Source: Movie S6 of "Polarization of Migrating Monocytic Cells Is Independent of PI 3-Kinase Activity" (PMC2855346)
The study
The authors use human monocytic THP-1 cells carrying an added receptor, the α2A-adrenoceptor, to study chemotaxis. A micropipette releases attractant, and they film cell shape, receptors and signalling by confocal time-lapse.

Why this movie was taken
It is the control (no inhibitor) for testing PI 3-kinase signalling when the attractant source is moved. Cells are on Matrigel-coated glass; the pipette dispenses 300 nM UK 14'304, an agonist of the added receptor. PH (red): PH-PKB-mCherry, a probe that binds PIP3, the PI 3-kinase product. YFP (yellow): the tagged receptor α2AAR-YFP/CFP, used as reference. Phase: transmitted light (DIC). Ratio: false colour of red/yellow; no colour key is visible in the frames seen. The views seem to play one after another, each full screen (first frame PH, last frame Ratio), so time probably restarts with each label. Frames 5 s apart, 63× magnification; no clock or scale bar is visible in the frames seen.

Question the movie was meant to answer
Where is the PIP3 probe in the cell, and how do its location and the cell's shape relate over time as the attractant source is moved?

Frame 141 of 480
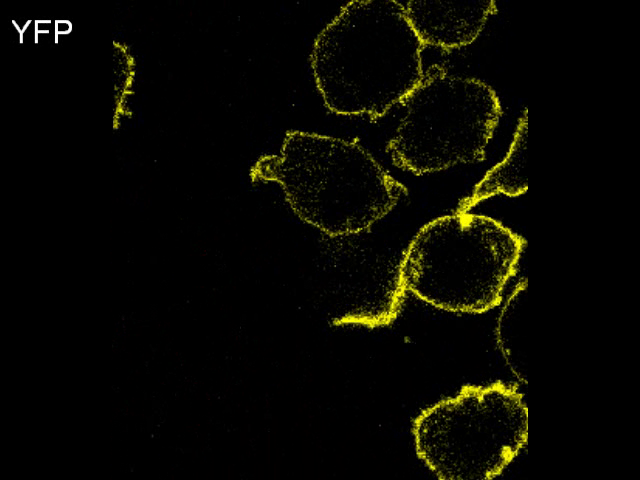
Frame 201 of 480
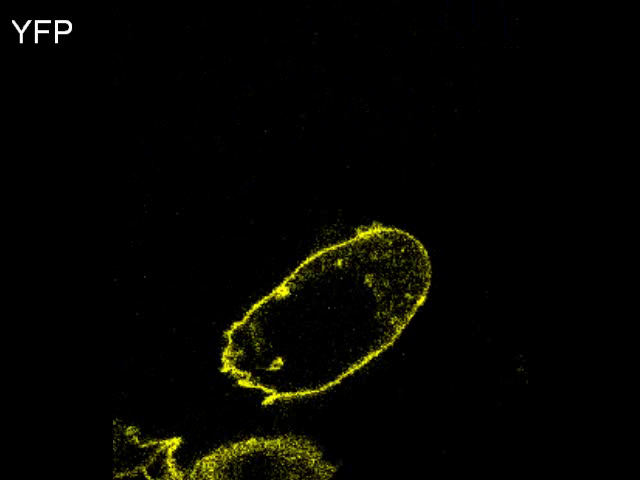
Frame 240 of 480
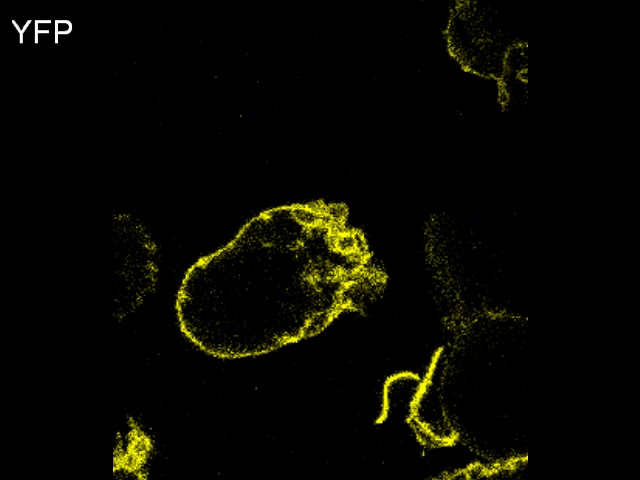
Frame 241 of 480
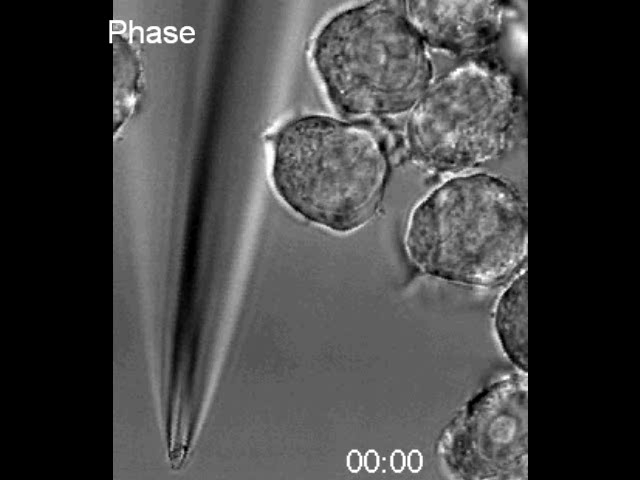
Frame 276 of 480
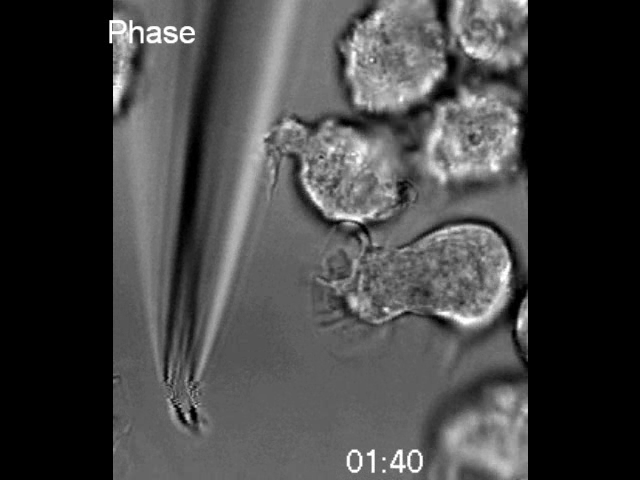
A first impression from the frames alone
The cell reverses direction without obviously turning its internal axis. Seen: in frames 192-206 grainy receptor signal and puncta fill the rear half, while a large zone toward the old front is nearly free of them. In frames 233-240 internal receptor structures lie at the new front and the empty zone lies behind. Transmitted light (frames 314-323) shows an internal boundary dividing the cell. The central cell instead has granules toward its protrusion and a clear, nucleus-like area behind (frames 247-261). Inference: if the empty zone is the nucleus, the lower cell goes from nucleus-forward to nucleus-behind simply by exchanging front and rear. Organelle or membrane stores near the old rear might favour a front forming there. No nuclear or centrosome marker is present.

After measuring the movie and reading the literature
Cell reverses, but its nucleus-like zone stays put
In one crawling monocytic cell whose attractant pipette was moved to its other side, a new front formed at the old tail while a nucleus-like zone inside barely moved, so that zone went from nearer the front to nearer the rear; the only other reversing cell that could be followed, which was drug-treated, ended the opposite way round.

No marker for nucleus, centrosome or endosomes exists in these movies, and no labelled U-turning cell was found, so cause cannot be tested. The one cross-check available, a second reversing cell, went against the first reader's mechanism.

What is seen, in 1 of 1 trackable cell of S6: by the time it reaches the pipette, the cell has a rounded tail full of grainy receptor signal and a large receptor-free zone nearer its front. The pipette leaves view at 3:45 and is at the other side by 4:00. A ruffle on the flank of the old tail is clear by 4:00-4:05 and spreads over it. A faint cloud there at 3:45-3:50 may precede the new placement, so I do not claim that the new gradient chose the site.

The interior hardly turned. From frame 201 to 219 the zone moved about 14 px in a cell over 200 px long, the gap to the old front fell from 50 to 17 px, and the larger cytoplasmic pool on the old-tail side became the new front. The centre-to-zone line turned about 28 degrees, mostly after the front existed. Afterwards (224-238) the zone moved about 30 px along with the cell; drift was not corrected. The forward bias was recent: at 165-172 the zone was central, and its area grew from about 6,000 to over 8,000 px by 194.

The zone is probably the nucleus (inference, about 80%): it lacks receptor, contains PH probe at near-cytoplasmic level at 198-208, and a transmitted-light boundary lies at its edge. The changing area and later fall in PH signal are cautions.

The idea that tail membrane stores favour a front there is not supported. S6 fits, but there store and pipette share a side. In S7 (wortmannin, touching neighbours) the patch was at roughly 60-90 degrees, the front formed near 180, and the patch ended at the rear with the empty zone forward; angles are noisy and the forward zone is measured in two frames. In S3, one of two cells protrudes beside its patch.

The source reports the flip and shows this cell at three times in Fig. 8A, without discussing the interior. Known work already says that the microtubule organizing centre follows the turning front, and that the nucleus stays while the centrosome swaps sides in Dictyostelium. What remains is a single THP-1 example, one for and one against: a new case of a known kind. Nuclear and centrosomal labels during repeated relocations would settle it.

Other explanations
1. U-turn or whole-cell rotation: excluded in the S6 cell (28 degrees, not 180). About 3%.
2. Nucleus actively moved front to rear: up to frame 219 it moved 14 px while the SW gap fell from 50 to 17 px, so outline change dominates. Later movement (about 30 px) is with the cell and toward the new front, not rearward. About 7%.
3. Focus or plane change: focus changes when the field is moved, and area changes outside 194-231 may reflect it. It could alter gaps; about 5-8% as main cause.
4. Zone is not the nucleus (vacuole or organelle-poor cytoplasm): PH probe inside argues against an empty vacuole; about 20%.
5. Receptor store dictates the new front: S6 for (but the store also faced the moved pipette, so confounded), S7 against (but wortmannin-treated and touching neighbours). About 10%.
6. Front starts where the cell was already prepared, before the new gradient: the faint cloud at frame 201 leaves this open. Not tested; about 20% for the first ruffle.
7. Organelle position decides reversal versus U-turn: not testable here.

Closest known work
Nearest: PMC2855346 (source, opened): the same cell and the same reversal; it does not describe the interior. 
PMC9179490 (opened passages): Dictyostelium around pillars; during reorientation the nucleus stays relatively unchanged while the centrosome changes side. Same kinematic idea with markers; different organism and setting.
PMC7900162 (opened passages): review saying the MTOC follows the turning front instead of guiding it (citing Ueda 1997 and Xu 2005, not opened). Same message about causality; turning, not flips.
PMC4197085 (opened passages): MTOC shifts continuously between front and back of the nucleus in leukocytes in vivo.
PMC8595366 (opened passages): HL-60 rear-to-front reversals limited by rear myosin II; passages returned contain nothing on nuclear position.
PMC12307229 (search abstract only): nucleus behind centrosome in dense environments.
Left as new: only the tracked passage, in one THP-1 cell, from nucleus-like zone nearer the front to nearer the rear during a polarity flip.

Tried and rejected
First segmentation merged neighbouring cells before frame 198 and gave false centroids; replaced by seeded tracking. In S7, frames 216, 230 and 237 leaked and were dropped; patch angles at 199-206 (-163, -113, -107 degrees) and at 223 (146 degrees, zone at -10) disagree with the trend stated above; the latter frame contains bright lamella in the outline. S7's zone is offset clearly toward the new front in only 2 measured frames (233, 240; 13-14 px). S5 could not be scored. S4's right-hand cell has a patch that shifts from the left side toward the top as protrusions form above and to the right; not measured. Drift correction, a marker test and a U-turn comparison were not done.

